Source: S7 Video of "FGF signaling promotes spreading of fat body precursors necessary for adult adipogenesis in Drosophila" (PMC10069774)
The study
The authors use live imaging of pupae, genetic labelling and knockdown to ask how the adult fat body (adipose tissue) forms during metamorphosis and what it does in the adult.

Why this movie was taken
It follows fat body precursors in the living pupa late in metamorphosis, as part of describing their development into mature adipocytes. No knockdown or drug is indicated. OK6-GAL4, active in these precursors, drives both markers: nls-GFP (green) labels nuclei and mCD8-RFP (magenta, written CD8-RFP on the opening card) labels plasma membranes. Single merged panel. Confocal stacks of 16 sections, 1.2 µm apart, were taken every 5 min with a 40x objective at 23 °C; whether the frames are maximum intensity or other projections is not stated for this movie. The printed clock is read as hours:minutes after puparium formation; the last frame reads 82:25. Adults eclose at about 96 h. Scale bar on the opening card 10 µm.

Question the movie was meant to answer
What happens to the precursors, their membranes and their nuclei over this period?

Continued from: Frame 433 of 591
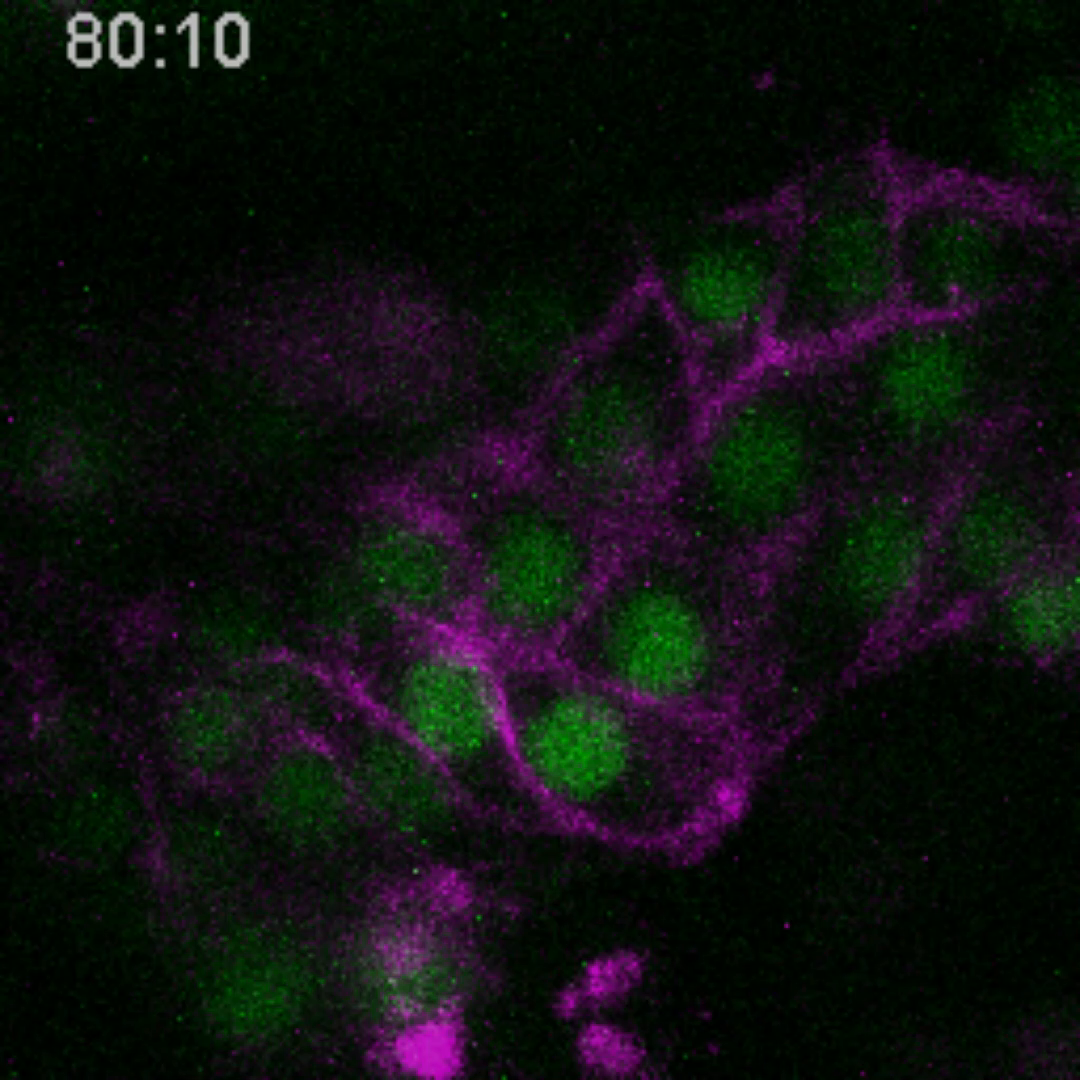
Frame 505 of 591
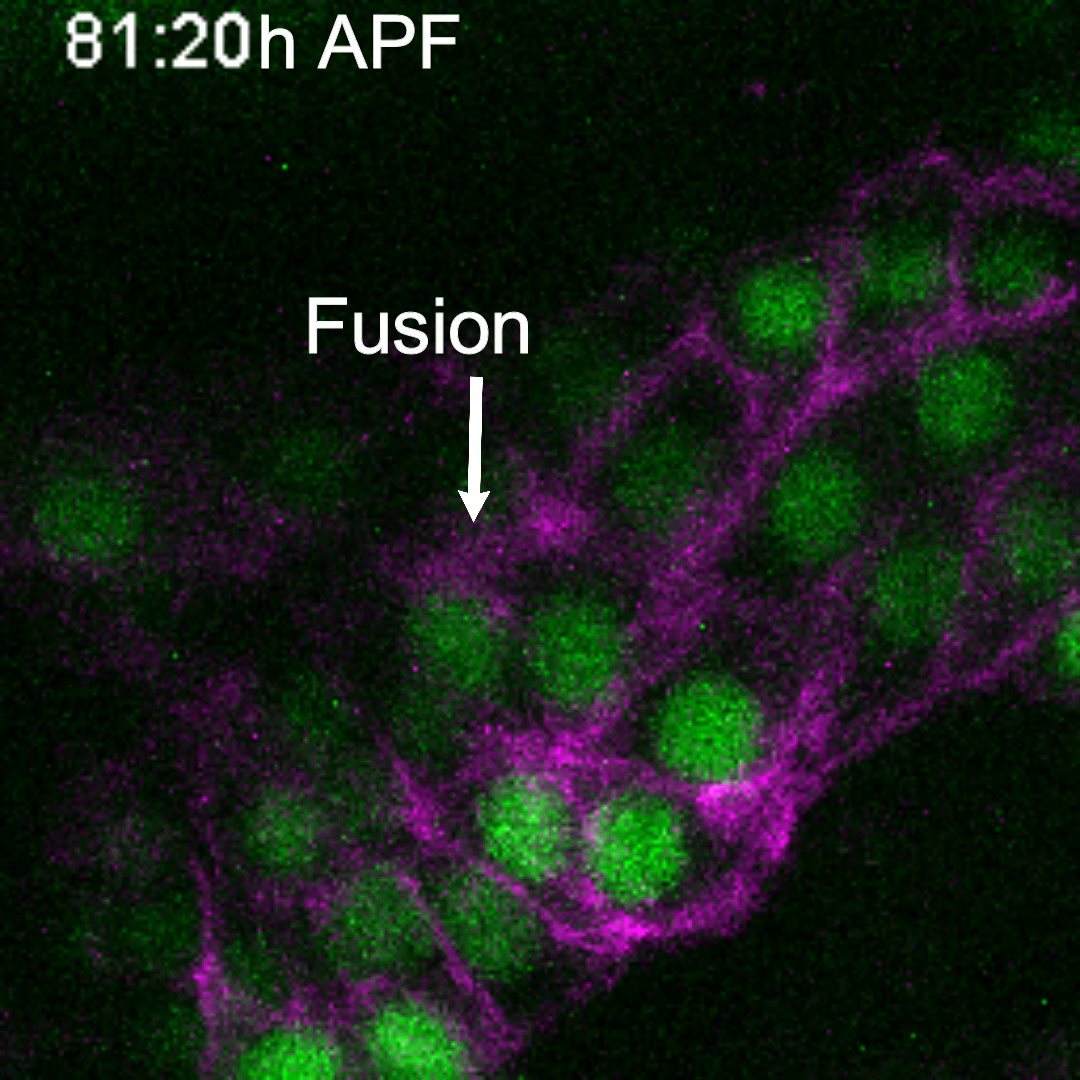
Two precursors just inside the rounded margin are probably beginning to fuse, at the site the authors mark from 80:55. A strong, arched mCD8-RFP wall runs between their nuclei through 80:50. At 80:55 it survives mainly at its inner end, at 81:00 as a dim stub, and from 81:15 no line remains. Both nls-GFP nuclei persist at nearly unchanged spacing, about 6.5 µm until 81:15, consistent with membranes merging and opening before any nuclear movement. Boundaries around the pair remain, although diffuse.

Tilt is still a concern: the strong wall on the flank of the margin cell, continuous through 81:05, is itself faint and patchy between its nuclei at 81:20. One gap is not enough to call another fusion. The thinner wall toward the margin cell's inner neighbour strengthens, so those two have not merged, and the pair beneath the thick diagonal membrane shows a clear wall at 80:50, so it was two cells.

The membrane-rich bodies are gone by 80:15, and two bright nuclei now lie there in the sheet, so the weak nls-GFP beneath the largest body probably belonged to a precursor. Similar clusters cross both cavities, one moving about 11 µm in five minutes with its bright spots kept together, as a macrophage full of engulfed membrane might.

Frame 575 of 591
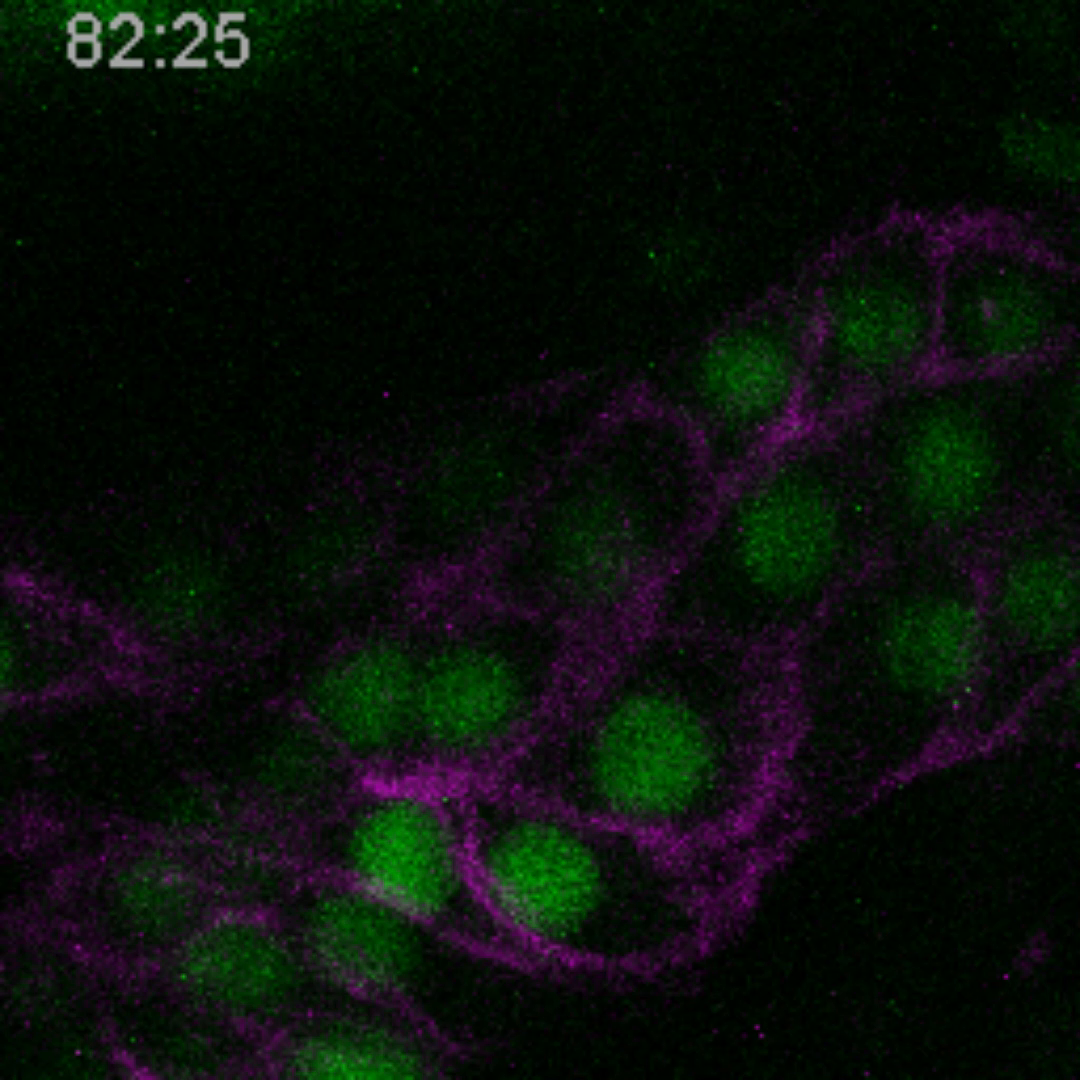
The marked precursors have probably become one binucleate cell, and their nuclei are now drawing together as in the two earlier fusions. No continuous mCD8-RFP wall returns between them for just over an hour, while the membrane beneath the pair sharpens. A short bar of mCD8-RFP, about 2 µm long, does appear between the nuclei at 81:45, is bright at 81:50 and faint by 81:55, then fades. It does not reach the membranes above or below, so it may be a leftover or internalised piece of the old wall, but a tilted wall glimpsed briefly cannot be fully excluded. The nuclei approach unevenly, from almost 6 µm at 81:20 to about 5.3 at 81:40, slightly wider again until 81:55, and about 4.5 from 82:15, when they nearly touch. Nuclei in the adjoining walled-off cells move farther apart meanwhile, so general tissue compression does not explain the approach. Microtubule motors are a plausible cause, but reshaping of the shared cell remains possible. Both nls-GFP outlines stay distinct, so nuclear fusion is not supported.

The margin cell did not fuse with its narrow neighbour: their wall returns by 81:40 as a strong arc, so the 81:20 gap was tilt. The wall to its inner neighbour also holds, showing that touching precursors do not all merge. The final dimming is an editing fade.

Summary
Precursors of the adult fat body, the fly's fat-storing tissue, have already joined into a sheet of mostly mononucleate cells, and selected neighbours then probably fuse in pairs. The movie shows three separate sequences, so they are not successive states of the same cells. In the first, the mCD8-RFP wall between two precursors becomes patchy at 75:45 and is gone by 76:05; their nuclei touch by 76:30 but are distinct again by 76:50. In the second, a wall thins from 73:25, breaks into a stub and specks, and is gone by 74:05; the nuclei meet by 74:30. In the third, a wall shortens at 80:55, is lost by 81:15, and the nuclei are nearly touching from 82:15. Presumably the apposed membranes open pores that widen, and leftover membrane is removed. Both nls-GFP nuclei persist each time, and no division is seen. Other walls fade and return as the sheet bends, so many neighbours stay separate.

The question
The movie answers it well for cytoplasmic fusion, but not completely. Walls disappear between precursors that began as separate cells, within about 15 to 40 minutes, and two nuclei remain in what looks like one shared cytoplasm (frames 121–145, 321–371, 476–505). No continuous wall returned, while neighbouring walls that had faded did come back, which argues against tilt. One caution is a short bar of membrane that appeared briefly between the third pair's nuclei (531–541). Nuclei come together without clear evidence of merging (145–225, 371–421, 505–575). Fusion of these precursors is also reported in other work (PMC11317099). Pores and mixing of contents are not visible here, so fusion is inferred from lost walls. The movie also cannot show how common fusion is, or how many nuclei a mature adipocyte finally holds.

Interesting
1. Nuclei approach each other after wall loss at all three sites, from about 6–9 µm to about 4 µm between centres, and always after the wall has opened or broken up. In the first cell most of this took only five minutes. This could be active positioning by microtubule motors, or reshaping of the merged cell. I am confident of the approach, but not of the cause; contact reversed in the first cell. Imaging microtubules while disrupting dynein or kinesin in precursors would test it.

2. Fusion is selective: one wall opens while adjoining walls hold, and cells remain mononucleate beside merged ones. Partners might differ in adhesion or fusion proteins, or might simply fuse at different times. Selectivity within these hours is fairly clear. Mixed two-colour clones, and knockdown of candidates from myoblast fusion, would help, with photoactivated cytoplasmic GFP confirming mixing.

3. Loose mCD8-RFP-rich bodies pass over the sheet and through the cavities, mostly without clear nls-GFP, in bursts of about 2 µm per minute. They could be fragments of dying precursors or shed membrane carried by hemolymph, or such membrane engulfed by unlabelled hemocytes, which become motile and phagocytic during metamorphosis (PMC10560556). Their looseness is well supported, their origin uncertain. Hemocyte labelling, a caspase reporter and blocking apoptosis would distinguish these.

